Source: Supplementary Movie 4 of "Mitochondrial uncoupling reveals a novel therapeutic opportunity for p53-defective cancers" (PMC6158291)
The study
The authors test how the drug niclosamide, a proton carrier that acts on mitochondria, affects human HCT116 colon cancer cells with p53 (p53+/+) or without it (p53-/-). One part asks what the drug does to calcium inside the cells, using an inactive niclosamide analog, the uncoupler FCCP and the solvent DMSO for comparison.

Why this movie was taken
It is listed as the solvent control, HCT116 p53-/- cells given DMSO (0.1%). The main text groups the movies slightly differently from the supplementary list, so the exact condition is not fully certain. Cells were loaded with Fluo-4 AM (green, brighter when cytosolic calcium rises) for 30 min and imaged live in a single widefield fluorescence view at 37 °C. According to the methods, the treatment was added 1 min after imaging began. The printed clock runs from 00:00 to 10:00, read as minutes and seconds. The methods give one image every 10 s, but the file holds more frames than that. Scale bar 20 µm.

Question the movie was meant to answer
Does the Fluo-4 signal in these cells change over the recording, and if so when and in which cells?

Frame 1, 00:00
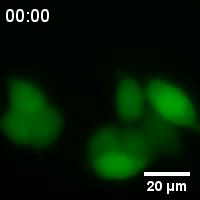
These HCT116 colon cancer cells, listed as p53-null, are at rest before any addition, and their Fluo-4 signal is the baseline against which later changes must be judged. Resting mammalian cells typically hold cytosolic calcium near 100 nM: plasma-membrane pumps expel it, SERCA packs it into the endoplasmic reticulum, and mitochondria take it up using their membrane potential. A proton carrier such as niclosamide or FCCP can collapse that potential, which may release mitochondrial calcium, limit its uptake, or starve the ATP-driven pumps. DMSO alone should do none of this, so if this is the solvent control as listed, it tests whether addition, handling or illumination moves calcium by itself.

The cells sit in two small groups, with overlapping bodies that make an exact count uncertain. Dye fills them diffusely, as expected for Fluo-4 in cytosol and often nucleus, though widefield blur would hide local calcium signals. A spindle-shaped cell and one cell or region in the rounded cluster are brightest, while a neighbour between them is barely visible. Because Fluo-4 is not ratiometric, these differences probably reflect dye loading and cell thickness as much as calcium. Only change within each cell over time will be informative.

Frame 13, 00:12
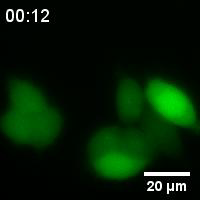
The spindle-shaped cell begins a cytosolic calcium rise of its own, about 48 s before the stated addition if the printed clock is right, so neither DMSO nor a drug would be the trigger. Its Fluo-4 signal is nearly steady for the first 4 s, then climbs through 12 s across the whole cell while its outline stays the same. Its neighbours do not brighten with it, which argues against an illumination change or a shared stimulus.

A rise over several seconds fits spontaneous release from the endoplasmic reticulum through IP3 receptors, where released calcium promotes further release, perhaps with entry across the plasma membrane. This movie cannot separate those sources. The smooth climb may partly reflect the file's uncertain frame interval.

The oval cell beside it dims modestly, as does the upper cell of the distant group, more slightly. They may be clearing calcium from an earlier rise; bleaching alone is less likely, because the bright rounded cell holds steady.

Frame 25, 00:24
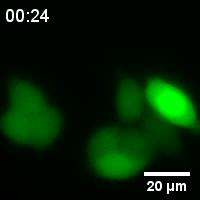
The spindle-shaped cell is still gaining cytosolic calcium faster than its pumps remove it, and this is still before the stated addition. Its Fluo-4 signal climbs at every step with no sign of turning over, and the rise now spans roughly 20 s. That looks more like a sustained imbalance than a brief puff, probably store release reinforced by further release or by entry across the plasma membrane. The cell's middle brightens most, where it is thickest and probably holds the nucleus, so this need not mark a local source. The display appears to clip there by 00:24, so the peak may be hidden.

The adjacent oval and faint cells do not follow, so no calcium wave or messenger is visibly passing between them, although weak coupling cannot be excluded.

The bright rounded cell now dims slightly, which weakens my earlier argument against bleaching; slow calcium clearance would look the same.

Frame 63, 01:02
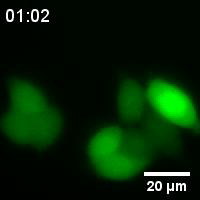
The spindle-shaped cell turns from gaining calcium to clearing it, while the compact cell in the rounded cluster, beside the bright crescent-shaped one, makes a first rise of its own. The spindle-shaped cell's Fluo-4 signal is highest at its unclipped rim near 00:36, stays high to about 00:44 and is receding by 00:56. Removal now outpaces supply, probably as IP3 receptors close and SERCA and plasma-membrane pumps catch up, so the imbalance was a slow transient rather than a lasting failure of calcium control.

The compact cell creeps upward from about 00:24, climbs steeply after 00:40 and levels off by 00:56 at roughly twice its starting signal. In the distant group, the lower cell farther from the other group also rises modestly, peaks near 00:44 and falls back by 01:02, and the upper cell gains a little. All of these precede the stated addition, which supports spontaneous signalling. The oval and faint cells between the spindle-shaped and compact cells stay dim, arguing against a cell-to-cell wave; ATP sensed unequally remains possible.

The whole field jumps by about 0.2 µm at 01:02, probably marking the addition. No shared response appears yet.

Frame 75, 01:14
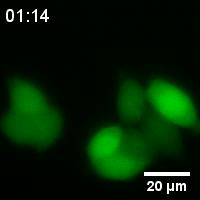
The spindle-shaped cell keeps clearing cytosolic calcium, while the compact cell in the rounded cluster, already raised by its first climb, starts a second one. The spindle-shaped cell's Fluo-4 signal falls at every step and its middle drops out of display saturation, so the recovery can now be followed directly. Bleaching cannot explain a loss this large while the oval neighbour stays nearly steady. SERCA and plasma-membrane pumps probably do most of the clearing, helped by mitochondrial uptake, and the decline continues across the stated addition time without visible interruption.

The compact cell eases slightly to about 01:08, then brightens from 01:10 to 01:14, while its crescent-shaped partner changes little. The turn follows the stated addition by roughly 10 s, so DMSO or fluid movement could have contributed. However, this same cell was rising before the addition, so a further pulse of store release within one spontaneous event is equally plausible.

The upper cell of the distant group begins to brighten by a few percent. No shared calcium rise is visible.

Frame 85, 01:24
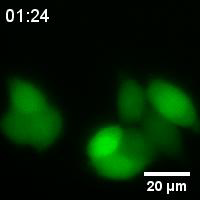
The compact cell in the rounded cluster is still gaining cytosolic calcium, while the spindle-shaped cell goes on clearing its own. The compact cell's Fluo-4 signal climbs at each step without turning over, making it the brightest cell. This second climb carries it well above the level its first rise reached, which fits IP3-receptor release reinforced by further release or by calcium entry, though the source remains untested. The opposite trends show that each cell is at its own phase, and brighter illumination could not produce both.

The crescent-shaped partner brightens modestly, but widefield blur from the compact cell may contribute. Blur cannot explain the distant group, where the upper cell and the lower cell facing the other group each gain roughly 10% in these 10 s, probably a small calcium increase in both. Coming within half a minute of the stated addition, these changes could include a weak response to DMSO or fluid movement. However, the oval and faint cells barely change, so a uniform response is not evident.

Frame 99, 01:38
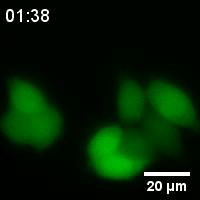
The compact cell turns from gaining cytosolic calcium to clearing it, while its crescent-shaped partner carries on a rise of its own. The compact cell's Fluo-4 signal climbs to about 01:28, where display clipping may hide its true peak, then drops quickly to near its partner's level by 01:38. This is another transient with working recovery: about half of the rise is cleared within some 10 s, while the spindle-shaped cell is still declining more gradually. Efflux and SERCA uptake may be stronger here, or calcium supply may have stopped more abruptly.

The crescent-shaped cell, brightening since about 01:16, keeps climbing after 01:30 as the compact cell dims, so blur from its neighbour cannot explain this part of the rise. The overlap could reflect IP3 or calcium crossing gap junctions, or local ATP, but independent spontaneous firing is just as possible.

The upper cell of the distant group and the lower one facing the other group have stopped rising noticeably, and the oval and faint cells barely change. Calcium activity therefore remains asynchronous, with no uniform response following the stated addition.

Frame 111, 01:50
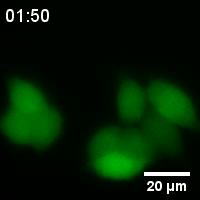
The compact cell in the rounded cluster, the one farther from the oval and faint cells, finishes clearing its calcium rise, while its crescent-shaped partner sustains its own. The compact cell's Fluo-4 signal falls steeply to about 01:44, then more slowly toward a dim level by 01:50. That slowing suits pumps such as SERCA and the plasma-membrane calcium ATPase, which slow as calcium drops and IP3 receptors presumably close. The partner stays high to about 01:46 and eases only slightly, so supply and removal are close to balance there.

The dim third cell in the cluster, the one nearer the oval cell, brightens gradually even as the compact cell darkens, so blur cannot explain it. Its timing is compatible with a slow relay through gap junctions or ATP, though chance remains possible. In the distant group, the lower cell farther from the other group gains nearly 20%, while the one facing the other group eases. The spindle-shaped cell dims slightly further, so the cells still do not respond in unison.

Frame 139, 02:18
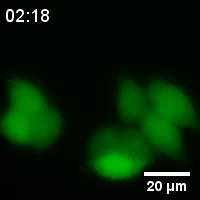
The faint cell beside the spindle-shaped cell, quiet until now, starts its own cytosolic calcium rise just after a lower cell of the distant group has peaked. The faint cell's Fluo-4 signal drifts up only slightly to about 02:08, lifts by 02:12 and is much stronger across the whole cell by 02:18. It therefore carries usable dye and can mobilize calcium, so its earlier silence was not simply poor loading. The oval cell and the distant group do not brighten with it, which argues against a focus or illumination change. Coming more than a minute after the stated addition, the rise fits another asynchronous store release better than a direct DMSO effect, though a delayed response remains possible.

The lower distant cell farther from the other group climbs steeply from about 01:56 to 02:05, to roughly 1.7 times its 01:38 signal, then begins to recover while its partner holds level. That is a clear transient in one cell, with no spread to the cell touching it.

The crescent-shaped cell eases to about 02:08 and then turns upward again, nearly together with the faint cell. The third cluster cell keeps its modest gain while the compact cell settles at a dim level.

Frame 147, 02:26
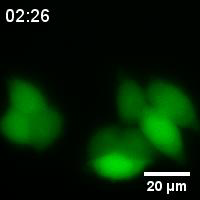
The faint cell beside the spindle-shaped cell and the crescent-shaped cell in the rounded cluster are both gaining cytosolic calcium. The faint cell's Fluo-4 signal climbs throughout the interval without turning over, so supply still exceeds clearance, as in the earlier transients. The crescent-shaped cell's second rise, under way since about 02:10, steepens through 02:26 and passes the level of its first. Its stores or entry pathways can evidently supply calcium again soon after the first rise, although it started from an already bright level.

These two rises began within a few seconds of each other, so a shared cue such as ATP is conceivable. However, the third cluster cell lying between them gains only about as much as blurred light from two bright neighbours might add, which gives no clear sign of a travelling wave, and chance overlap fits equally well. Meanwhile the brighter of the distant group's lower cells dims as it continues its recovery, and the oval cell stays nearly level. Such different trends across the field argue against brighter illumination or a uniform solvent response.

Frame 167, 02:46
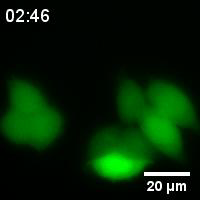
The faint cell beside the spindle-shaped cell turns from gaining cytosolic calcium to clearing it, while the crescent-shaped cell pushes its second rise to a sustained high. The faint cell's Fluo-4 signal peaks at about 02:32 to 02:36, roughly 20 to 25 s after onset, then falls steadily to 02:46, still far above its quiet level. A similar climb and self-limited recovery in several cells suggests a common mechanism, probably IP3-receptor release that closes while SERCA and plasma-membrane pumps catch up.

The crescent-shaped cell brightens to about 02:40 and then holds, its middle apparently clipped, so a slow decline could be hidden. Calcium entry could be prolonging this rise, but that is untested.

The spindle-shaped cell brightens slightly and keeps its gain as its neighbour dims, so blur is not the whole cause. In the distant group, the upper and brighter lower cells dim while the lower cell facing the other group starts upward from about 02:30 and gains roughly a fifth, leaving the activity asynchronous.

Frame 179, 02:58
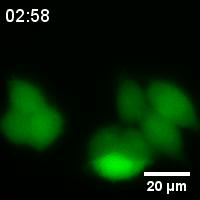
The faint cell beside the spindle-shaped cell has cleared roughly two thirds of its cytosolic calcium rise, about 45 s after that rise began. Its Fluo-4 signal falls at every step but at 02:58 is still brighter than the oval cell's and well above its own quiet level, so recovery is under way rather than complete. SERCA and plasma-membrane pumps evidently still have enough ATP to bring calcium down roughly two minutes after the stated addition, which fits an inert solvent, though glycolysis could supply that ATP even with an uncoupler present.

The crescent-shaped cell stays high, but its saturated middle eases from about 02:50, probably the start of slow recovery, with supply still nearly matching removal. The spindle-shaped cell also dims, reversing its small gain; some of this may be less blurred light from its darkening neighbour.

In the distant group, the lower cell facing the other group keeps brightening and now stands out from its partner at about 1.3 times its level half a minute earlier. That marks another independent calcium rise, since dimming cells elsewhere rule out brighter illumination.

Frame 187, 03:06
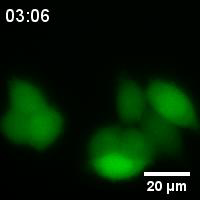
The faint cell nears its quiet level of cytosolic calcium, and the crescent-shaped cell in the rounded cluster is now clearly clearing its long second rise. The faint cell's Fluo-4 signal drops at each step to 03:06, leaving it dimmer than the oval cell, so its transient has run for about 55 s from onset to near-complete recovery.

The crescent-shaped cell dims steadily as its middle leaves display saturation, so removal now exceeds supply, probably through SERCA and plasma-membrane pumps once release or entry wanes. It is still the brightest cell.

The spindle-shaped cell brightens from about 03:00 as the faint cell darkens, which blur cannot explain; this may be the start of another rise, though it is still small. The dim cells above the crescent also gain slightly, while the distant group fades a little. The cells remain out of step, with no sign of a uniform solvent response.

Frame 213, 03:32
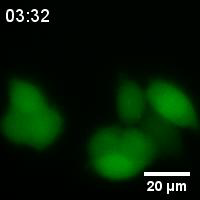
The crescent-shaped cell has cleared its long second calcium rise back to about its brightness at the start, and activity across the field has become quieter. Its Fluo-4 signal falls at every step and by 03:32 only modestly exceeds that of its cluster neighbours. This decline, running since about 02:50, is slower than the compact cell's earlier drop. Some calcium entry or release probably persists while SERCA and plasma-membrane pumps work, although weaker pumping would look the same.

The spindle-shaped cell's renewed rise peaks near 03:16, about a quarter above its level before the rise, and reverses, so only a modest, self-limited transient developed. The faint cell reaches its floor by about 03:14 and stays there, completing its recovery.

The cluster cell nearer the oval cell holds and slightly extends its gain as the crescent darkens, which excludes blur. In the distant group, the brighter lower cell fades most of the way toward its partner while the upper cell gains a little. Such opposite trends argue against bleaching alone and still show no uniform solvent response.

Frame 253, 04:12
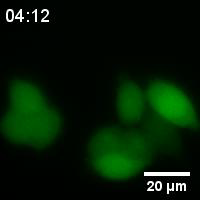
The cells are mostly clearing calcium, and no new large transient starts in this interval. In the rounded cluster, the cell nearer the oval cell ends a slow, sustained elevation that had built up since about 01:20 to roughly 40% above its starting signal: its Fluo-4 signal holds until about 03:44, then falls back to its starting level by 04:12. Such a long plateau suggests supply, perhaps calcium entry, that kept pace with pumping until it stopped. Its compact neighbour fades over the same period, more modestly, and the crescent-shaped cell also loses a little more signal. The crescent's decline has therefore slowed, as expected when pumps approach a resting balance between leak and removal.

In the distant group, the upper cell's small gain lasts to about 03:44 and then reverses, and the lower cells dim gradually. So many parallel declines could include bleaching or dye loss. Bleaching alone does not fit, because the spindle-shaped cell holds and brightens slightly by 04:12, as the oval cell may too. About three minutes after the stated addition, calcium is not building up across the group, which fits an inert solvent with working calcium removal.

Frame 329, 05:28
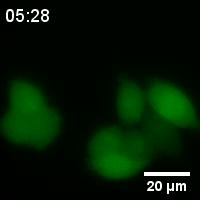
The cells stay in a quiet phase in which calcium supply and removal nearly balance, and none starts a large transient in these 76 s. The spindle-shaped cell's Fluo-4 signal wavers without a clear rise, then is visibly lower by 05:28, so its small gain at 04:12 did not develop. The crescent-shaped cell dims until about 04:50 and then recovers slightly, while the upper cluster cell farther from the faint cell also gains a little by 05:28. Those late gains are probably minor fluctuations in leak, release or entry; some overlap through blur is possible. Because they coincide with dimming of the spindle-shaped cell, neither an illumination change nor bleaching alone explains them.

The oval and faint cells and the distant group change little. More than four minutes after the stated addition, calcium shows no group-wide build-up, as expected for an inert solvent. Why the early transients subsided is unknown: stores or stimulation may have declined, or few cells may simply be between spontaneous events.

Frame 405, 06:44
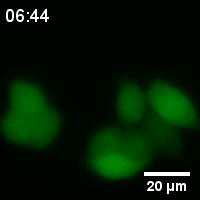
The cells remain near calcium balance, with only the crescent-shaped cell drifting modestly upward, and again no large transient starts. Its Fluo-4 signal changes little until about 05:52, brightens by 06:20, then levels off and stays slightly above its 05:28 level at 06:44. Supply briefly exceeded removal and the two then came back close to balance, probably through a small store release or entry that never recruited the stronger feedback of its earlier rises. A slow change in cell thickness or focus could add to so small a difference.

The upper cluster cell farther from the faint cell ends slightly dimmer, so its small gain at 05:28 did not develop. The spindle-shaped, oval and faint cells show no lasting change, and the distant group's lower cells may gain slightly. More than five and a half minutes after the stated addition, this still shows no shared calcium build-up, although quiet calcium alone cannot establish that mitochondria are unaffected.

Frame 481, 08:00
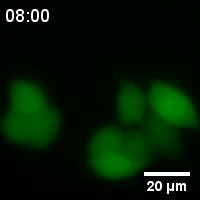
The crescent-shaped cell gives back its small calcium gain, and the other cells stay close to balance, with no large transient starting in these 76 s. Its Fluo-4 signal eases gradually, mostly by about 07:08, and by 08:00 it no longer outshines the spindle-shaped cell. Removal therefore slightly exceeds supply again, probably through SERCA and plasma-membrane pumps after a brief release or entry.

The upper cluster cell farther from the faint cell gains slightly by about 07:22 and keeps that gain while the crescent dims, so blurred light from its neighbour is not the cause. The spindle-shaped cell also ends marginally brighter, whereas the lower cells of the distant group dim a little. These opposite drifts suggest small cell-specific shifts in leak or entry, although slight focus or thickness changes could contribute. Nearly seven minutes after the stated addition, there is still no shared calcium build-up, as expected for solvent alone.

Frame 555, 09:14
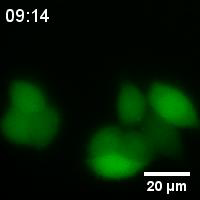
The crescent-shaped cell starts a new calcium rise, its strongest since the long second one, ending the quiet phase for this cell. Its Fluo-4 signal is nearly flat until about 08:24, lifts by 08:36 and is still climbing at 09:14, by then nearly half above its 08:00 level, making it the brightest cell again. The climb is slower than the roughly 20 s rises seen earlier, so supply probably exceeds removal only modestly, through gradual store release or entry. This cell can evidently still mobilize calcium, which weakens my 05:28 suggestion of run-down stores, at least here.

The upper distant cell makes a brief gain of its own near 08:14 and partly loses it by 08:36. Between 09:02 and 09:14 the oval cell and, slightly, the spindle-shaped cell, the cluster cell nearer the oval cell and the lower distant cell farther from the other group also brighten. Small calcium gains are possible, but so many at once could include a focus change. The faint cell changes little, and even eight minutes after the stated addition there is no large uniform solvent response.

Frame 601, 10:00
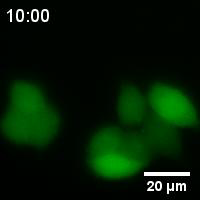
The crescent-shaped cell stops gaining calcium and begins a slight recovery, while the small gains that accompanied its rise fade. Its Fluo-4 signal holds to about 09:30, then eases, so supply and removal have come back close to balance, but the movie ends before clearance can be followed. The oval cell dims early in the interval, and the lower distant cell farther from the other group fades toward its partner's level after about 09:35. The cluster cell nearer the oval cell also dims slightly. These were at most brief, weak calcium increases, and reversal of a focus shift could contribute. The spindle-shaped, faint and upper distant cells change little overall.

Over ten minutes, individual cells raised and mostly cleared calcium at different times, beginning before the stated addition. In the companion FCCP movie of p53-null cells, every visible cell brightens about 1.5-fold or more within 10 s of the addition; nothing here resembles that, which fits the solvent control as listed. Asynchrony alone is not proof, because the companion listed as niclosamide in p53-null cells also shows staggered rises. With so few cells, a weak DMSO effect on spontaneous activity cannot be excluded, and mitochondrial function was not measured.

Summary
Cytosolic calcium in these HCT116 cells reflects a balance between supply, from endoplasmic reticulum stores or entry, and removal by SERCA and plasma-membrane pumps, with mitochondrial buffering. Fluo-4 shows that balance tipping in single cells at different times. The spindle-shaped cell starts rising by 00:12, stays high to about 00:44 and then recovers, with a smaller rise peaking near 03:16. The compact cluster cell rises in two steps, the first from about 00:24 to 00:56 and the second from 01:10 to 01:28, and is dim again by 01:50. The crescent-shaped cell rises from about 01:16, climbs again from 02:10, holds high to about 02:50 and is back to its starting level by 03:32. In the distant group, one lower cell peaks near 02:05 and its partner near 02:58. The faint cell rises from about 02:10, peaks near 02:34 and is quiet by 03:14. The third cluster cell stays moderately raised from about 01:20 to 03:44. The field is then quiet until about 08:24, when the crescent-shaped cell starts a slower rise that eases after 09:30. IP3-receptor release ended by receptor closure and pumping is the probable mechanism, but the movie shows only the calcium signal, not its source.

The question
Yes, Fluo-4 changes, but cell by cell and mostly reversibly. Large transients occur in the spindle-shaped, compact, crescent-shaped and faint cells, mainly before 03:32. The lower distant cells and the third cluster cell show moderate rises of roughly 1.3 to 1.7 times, and the oval and upper distant cells only small changes. Activity starts before the stated addition at 01:00: both the spindle-shaped cell and the compact cell's first step precede it. The frames at 01:24 and 02:46 show different cells active, 04:12 shows the quiet state, and 10:00 shows no group-wide increase, although the crescent-shaped cell remains somewhat raised. The movie answers when and where the signal changes clearly, apart from clipped peaks and overlapping cells. It answers only partly whether DMSO matters. Between 01:10 and 01:28 two distant cells gain about a fifth while the compact and crescent-shaped cells rise, so a weak effect of the addition cannot be excluded. A burst like that of the companion FCCP movie, where every visible cell brightens at least about 1.5-fold within 10 s, is absent. The condition itself is not fully certain, and the companion listed as niclosamide in p53-null cells also shows staggered rises.

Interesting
Large transients crowd into the first three and a half minutes. Illumination, handling or a medium change may provoke them, or the cells may just have been between events later. I have low confidence, with so few cells. Longer recordings before addition, lower light and sham additions would test this.

Some neighbours overlap in time: the crescent-shaped cell keeps rising as the compact cell falls from about 01:30, and it turns up again within seconds of the faint cell at 02:10. This could be a slow relay through gap junctions or ATP, but chance is equally plausible; the two lower distant cells touch yet peak almost a minute apart. Faster confocal imaging, apyrase, a gap-junction blocker and timing statistics over many cell pairs would separate these.

Transient shape differs between cells: the compact cell clears half its rise in about 10 s, while the crescent-shaped cell stays high and fires again. The difference is clear, although clipping hides the peaks. Its cause, perhaps store-operated entry or weaker pumping, is a guess. Calcium-free medium, entry inhibitors, and thapsigargin to block SERCA, with a ratiometric indicator, would test it.

